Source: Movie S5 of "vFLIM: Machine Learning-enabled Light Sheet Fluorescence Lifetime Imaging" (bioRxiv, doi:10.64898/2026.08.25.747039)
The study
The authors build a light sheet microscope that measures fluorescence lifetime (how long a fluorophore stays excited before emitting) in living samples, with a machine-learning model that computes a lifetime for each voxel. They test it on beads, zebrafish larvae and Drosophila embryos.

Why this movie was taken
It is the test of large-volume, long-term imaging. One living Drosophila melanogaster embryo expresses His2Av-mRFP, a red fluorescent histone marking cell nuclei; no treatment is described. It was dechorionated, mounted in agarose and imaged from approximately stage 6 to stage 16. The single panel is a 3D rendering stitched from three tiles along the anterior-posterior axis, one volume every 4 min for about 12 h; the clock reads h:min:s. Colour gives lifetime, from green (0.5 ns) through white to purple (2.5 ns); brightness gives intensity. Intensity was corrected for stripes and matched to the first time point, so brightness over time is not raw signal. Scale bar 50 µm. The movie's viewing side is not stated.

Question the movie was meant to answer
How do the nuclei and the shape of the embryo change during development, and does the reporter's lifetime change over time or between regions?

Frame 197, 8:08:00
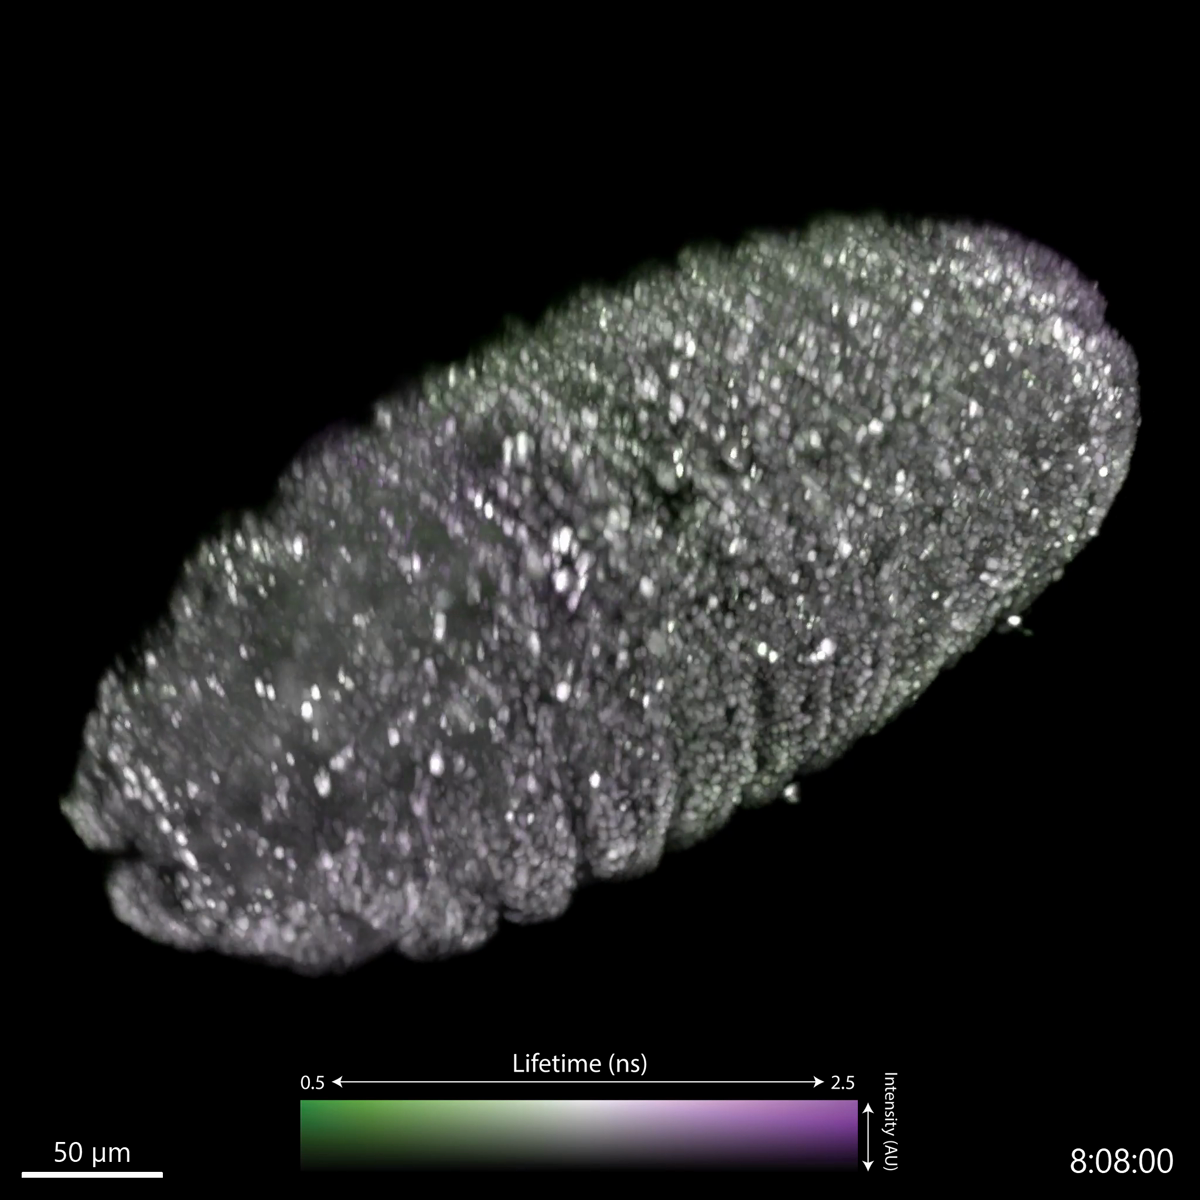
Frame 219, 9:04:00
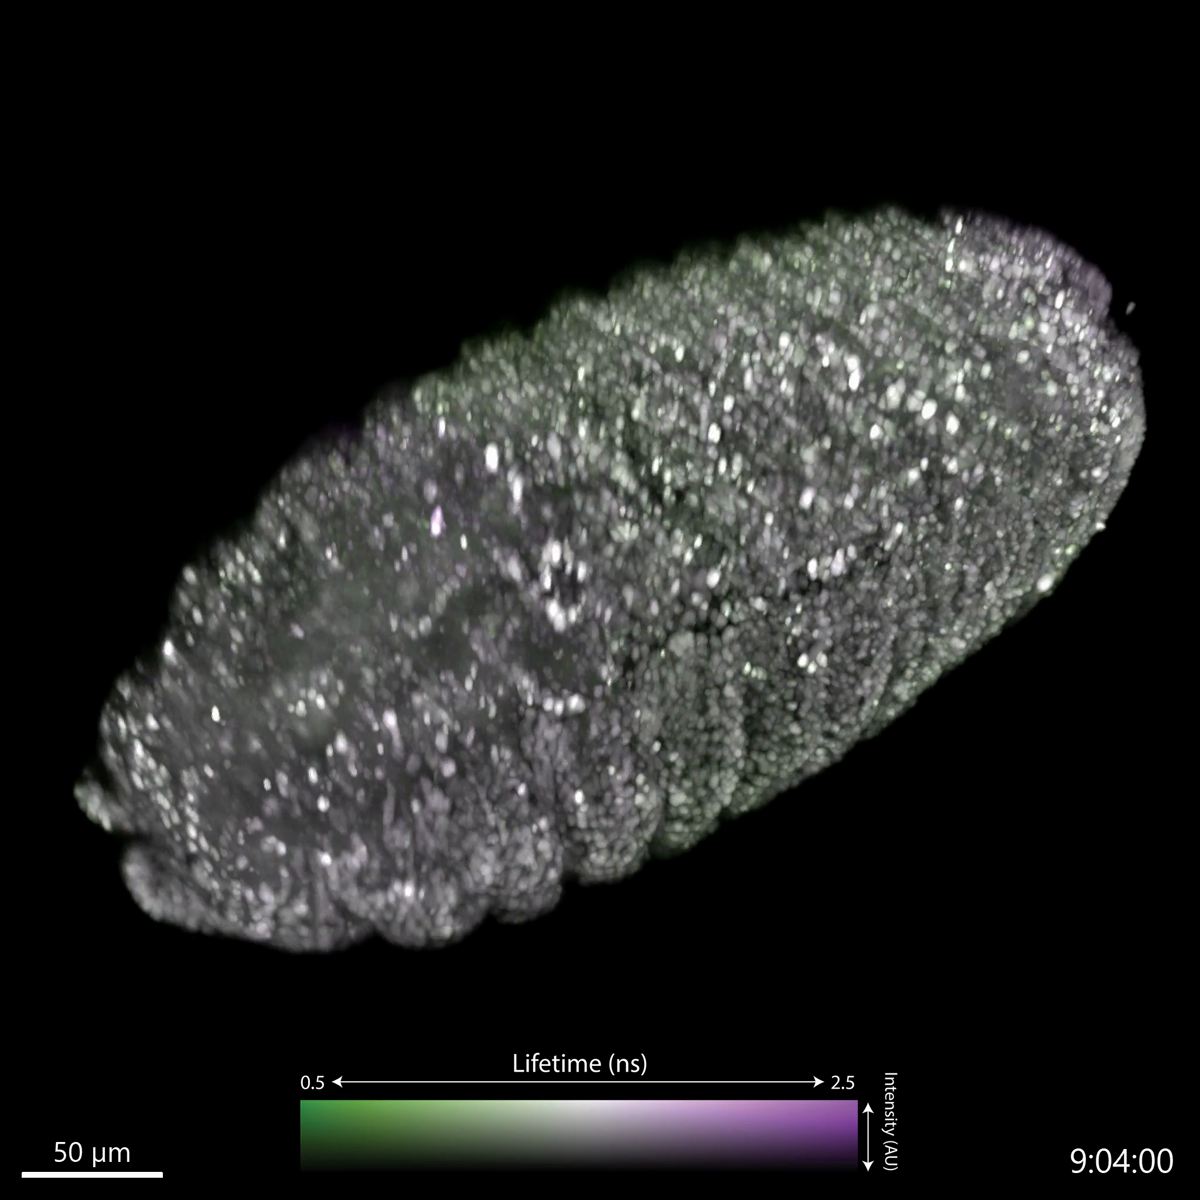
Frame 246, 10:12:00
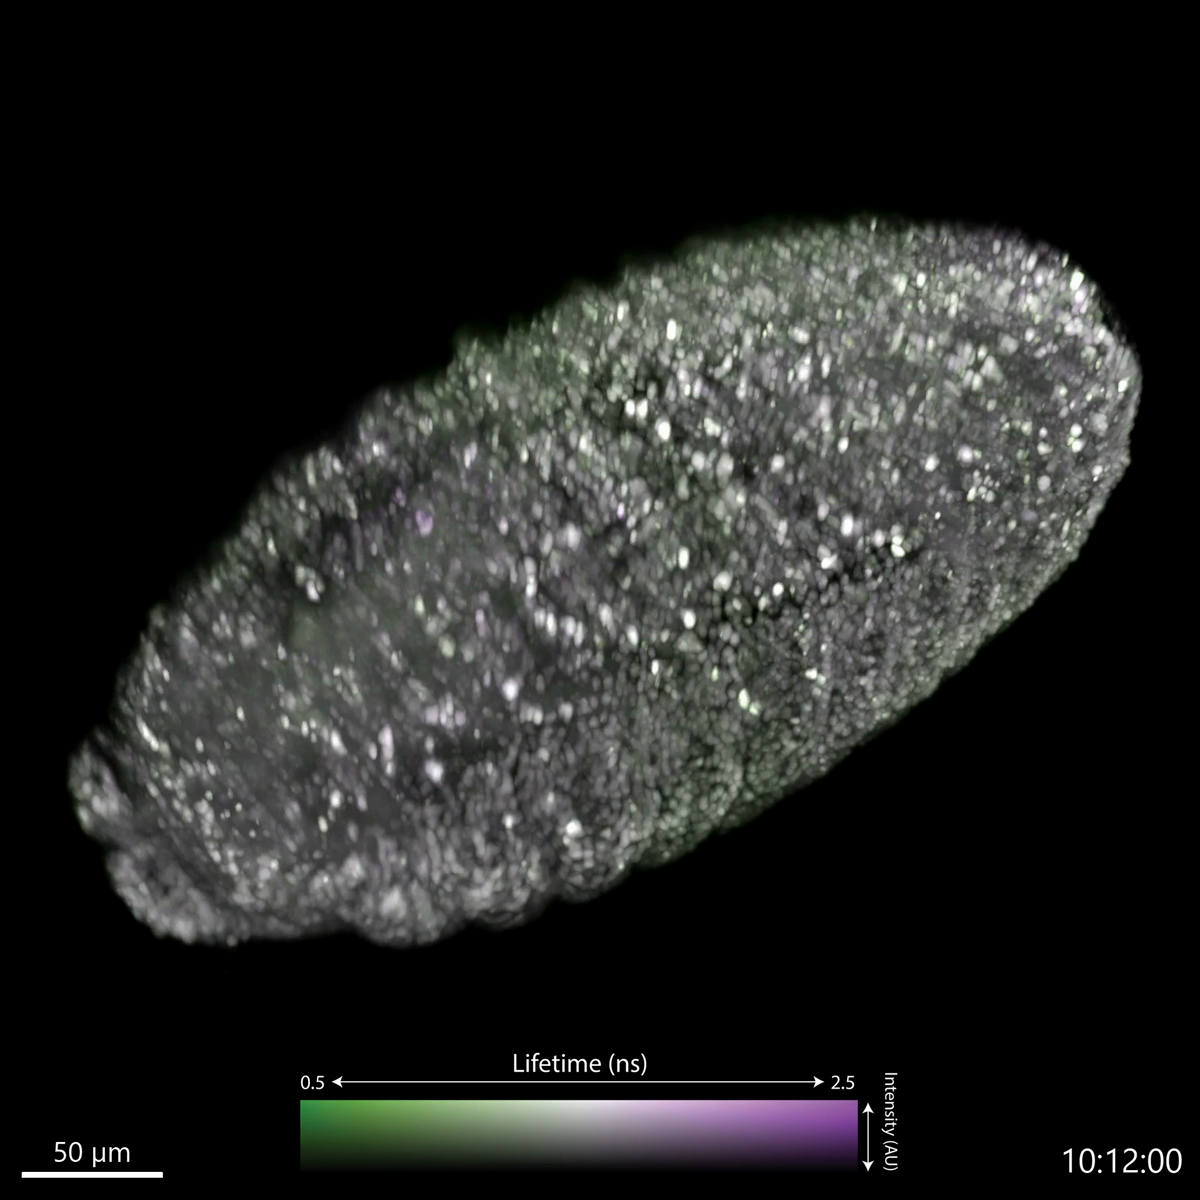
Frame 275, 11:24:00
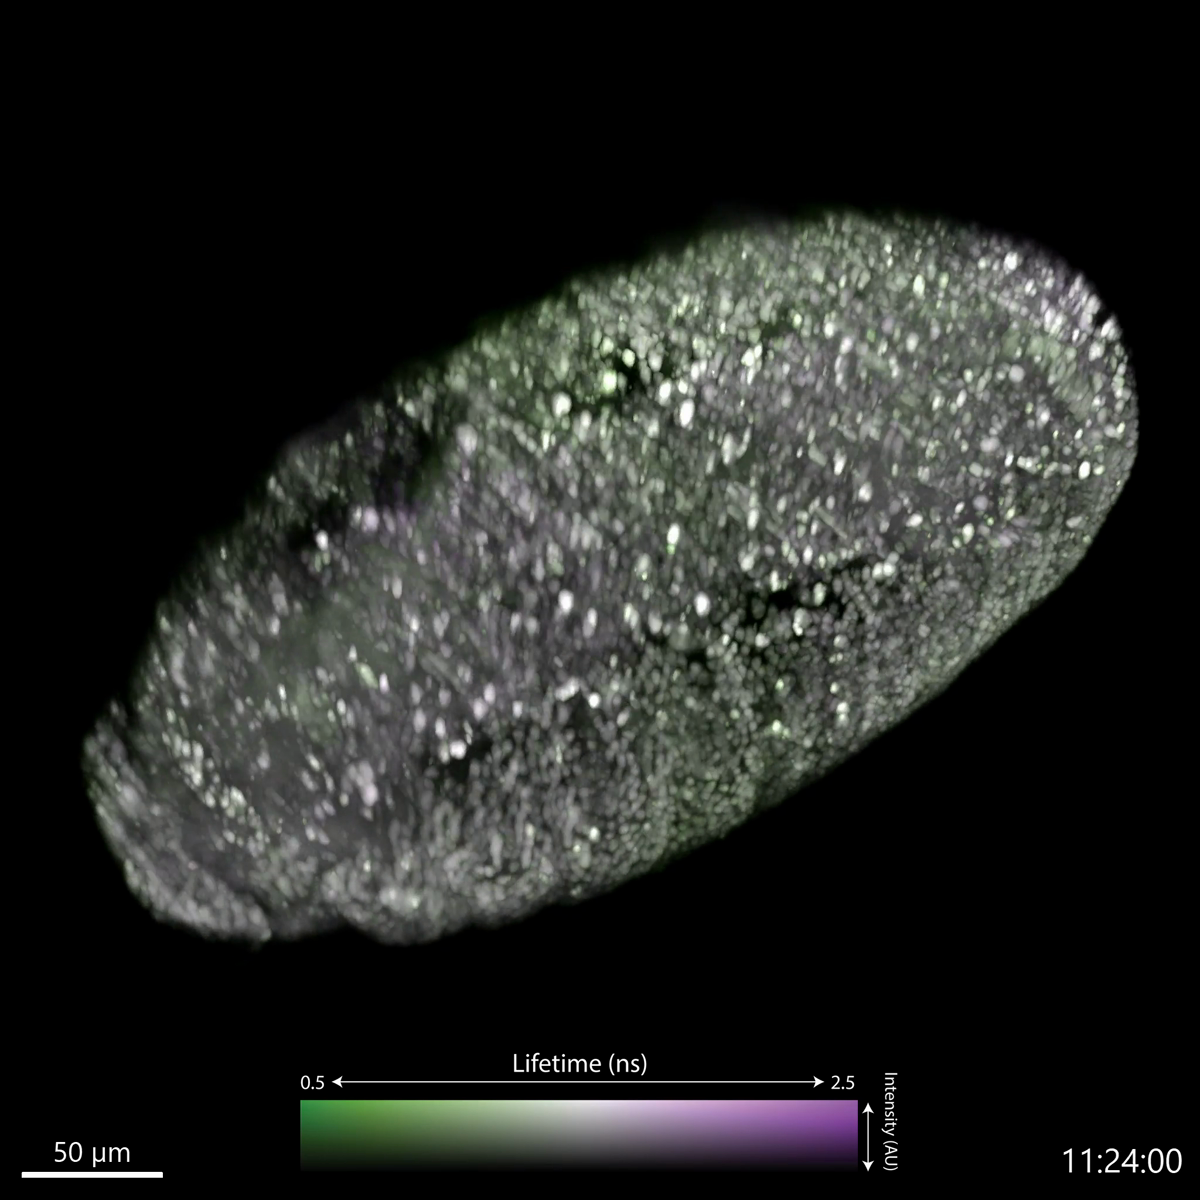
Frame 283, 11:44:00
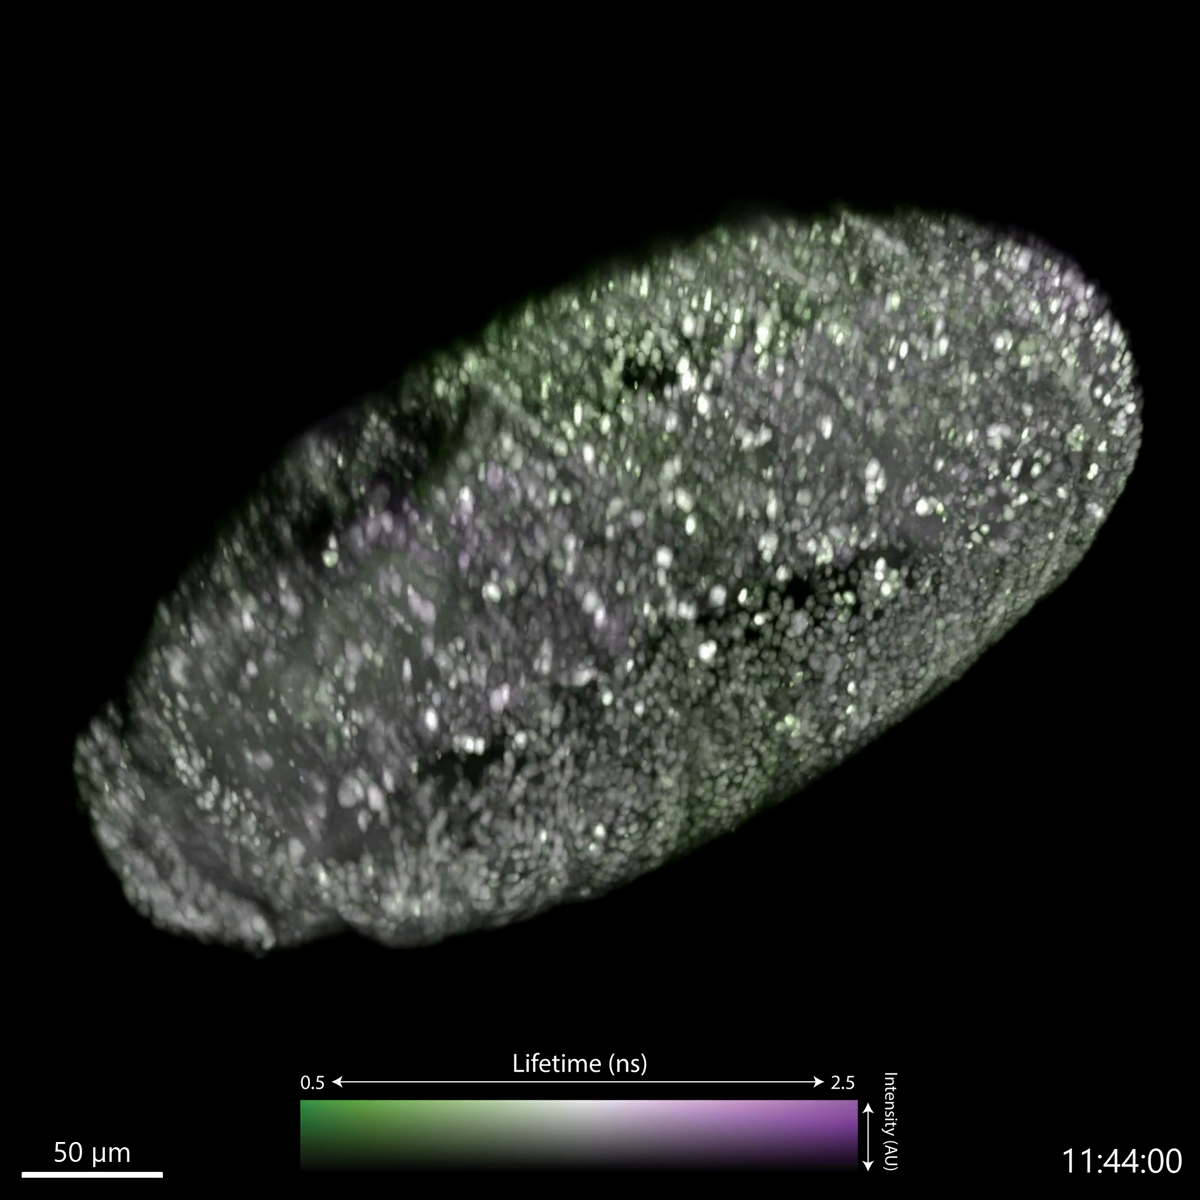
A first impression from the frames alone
Late nuclei seem to split into two lifetime classes: large nuclei longer, small compact bodies shorter. Frames: from about 10:00, small compact bright bodies in the thin domain and along the notched-pole rim read toward the short end of the scale. Several large nuclei near the lower epidermal margin, in the same half, stay mid-scale or slightly longer. A global drift, depth gradient or tile step should not sort neighbours by nuclear size. Established: amnioserosa cells have large flat nuclei; macrophages engulf apoptotic corpses at these stages; red fluorescent proteins of this family can persist in lysosomes. Inference: the short-lifetime bodies may be condensed or engulfed dying nuclei in an acidic, altered environment, and the large ones amnioserosa or other large-nucleus cells. If so, lifetime separates live nuclei from corpses with one marker. The notes treat the late shortening mainly as haze.

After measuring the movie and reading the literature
No late split of nuclei by lifetime
Small bright bodies in this fly embryo do read slightly shorter in lifetime than large nuclei, but only by about 0.01 to 0.03 nanoseconds in one continuous distribution that is present from the first hour, so the movie does not show a late second class of dying nuclei.

Said first: the tests that would settle cause (photon counts, raw decays, unlabelled tissue, a macrophage or caspase marker, a second embryo) cannot be run on a rendered movie. What can be tested is whether a late, size-sorted lifetime class exists. It does not appear to.

The impression has a true core. Small bodies in the thin domain read shorter than large ones in 26 of 26 late volumes, but by a median of 0.011 ns, and the interval excludes zero in only 8 of 26. The same sign is seen in 16 of 16 early volumes and 11 of 12 middle ones, and after local background subtraction the difference is larger early (0.026) and mid (0.031) than late (0.018). A process that starts near ten hours, such as accumulation of engulfed corpses, predicts the opposite. Short-lifetime bodies are also enriched among small ones in 16 of 16 early volumes. At frames 264 and 283 the strongly short bodies have ordinary size.

The method could have seen a split. Injected differences of 0.05 ns or more came back after background subtraction, and a zero difference came back as zero. Beads of two sizes and dyes separated clearly with 44-46 objects.

The contrast that the reader noticed, small rim bodies against large lower-margin nuclei, is the strongest: 0.063 ns after subtraction, 26 of 26. But the rim is shorter than the margin at matched size too, for small (25 of 26) and large bodies (23 of 26), and was so by mid movie. Most of the contrast is therefore place. Whether place means tissue, tile or depth is untested.

Why two classes? The embryo's lifetime sits at the scale's white point, so hundredths of a nanosecond turn a body green or pink. Histogram gaps lie at the same values in every tested frame, and a simulated single population rounded in video colour also breaks into bands.

One result went against my first account: display-level haze does not make the size gradient, since injected faint small bodies showed none. The gradient survives contrast matching and is unexplained. Mixing in raw voxels, model bias and real nuclear differences all remain.

The paper plots the mean falling from about 1.46 to 1.36 ns with an SD near 0.11 and calls it noise; it analyses neither size nor cell type. Its simulated error is 0.045 ns. Published work supports small acidified corpses at these stages but not an acid effect on mCherry lifetime. What is left is a tiny gradient in one embryo.

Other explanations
A) Late corpses with altered mRFP (about 3%). For: macrophages hold small acidified corpses at stages 12-16 (PMC7612538); at frame 283 alone short bodies are enriched among small ones (p=0.015 uncorrected); small rim versus large margin is 26/26 late. Against: gradient and short tail are present in 16/16 early volumes; late gradient is weaker; the rim is shorter for large bodies too (25/26); mCherry, a relative of mRFP1, shows no phasor G change with pH (PMC9556823). 
B) Regional, tile or depth difference (about 75% as the cause of the rim versus margin contrast). For: holds at matched size, 25-26 of 26 raw. Against as a full account: a size difference remains within rim (24/26) and margin (25/26). Anatomy versus tile is untested. 
C) Raw-voxel mixing or photon-count bias of the lifetime model (about 55% for the gradient). For: S7 shows lower, wider values at the embryo surface at 0 and 660 min. Against: gradient survives display-level contrast matching and background subtraction. Needs raw data. 
D) Real nuclear size, cell-type or cycle dependence of lifetime (about 25% for the gradient). For: repeatable per-body lifetime, consistent sign. Against: effect below model error; no marker. 
E) Display-level haze blending as the cause of the gradient (about 10%): failed the injection test. 
F) Amnioserosa identity of large nuclei: doubtful. Fig. 5d puts head involution at the notched left pole in the same orientation, so the thin domain is probably head; Fig. 5c is hard to reconcile with that.

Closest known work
Nearest opened: PMC7612538 (passages): corpses inside Drosophila embryonic macrophages followed with intensity reporters; same stages and compact corpses, but no lifetime and no histone-mRFP. 
PMC9556823 (passages): mApple lifetime falls from 2.2 to 1.3 ns between pH 7.4 and 4.6, mCherry G value unchanged; lifetime as acid readout, different protein, no corpses. 
PMC5898265 (passages): compaction shortens H2B-GFP lifetime through FRET to H2B-mCherry; here there is one fluorophore. 
PMC8702996 and PMC10904561: histone FRET-FLIM, found by search, not opened. 
What is left as new: only an unexplained 0.01-0.03 ns size gradient in one embryo; no paper on it was found in 6 searches.

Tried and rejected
Needed but impossible here: photon-count matching, two-component fits on raw decays, unlabelled autofluorescence control, hemocyte/caspase/lysosome markers, a second embryo. 
Against my own first reading: display haze does not create the gradient; the late single-frame CIs that included zero after subtraction hid a consistent sign (19/26 volumes), so they show weakness, not absence; volumes 4 min apart contain the same bodies and are not independent; a regression kept a size term of 0.008-0.009 ns per SD (t 3.3-3.7) in the late thin region; the rim-margin difference survives subtraction. 
Mixtures: two components with a small short one (mean -0.088, weight 0.05) at frame 283, BIC gain only 4; at frame 210 BIC gain 140 with nearly equal means, so mixtures do not identify a late class. 
The 0.2 ns injection without subtraction was compressed to 0.066, so raw values understate differences. At a true split of 0.05 ns the raw CIs include zero. 
Two scripts failed on syntax or formatting. Fixed boxes stand in for anatomy; blob sigma is a proxy for nuclear size. S2 dropped as a control.

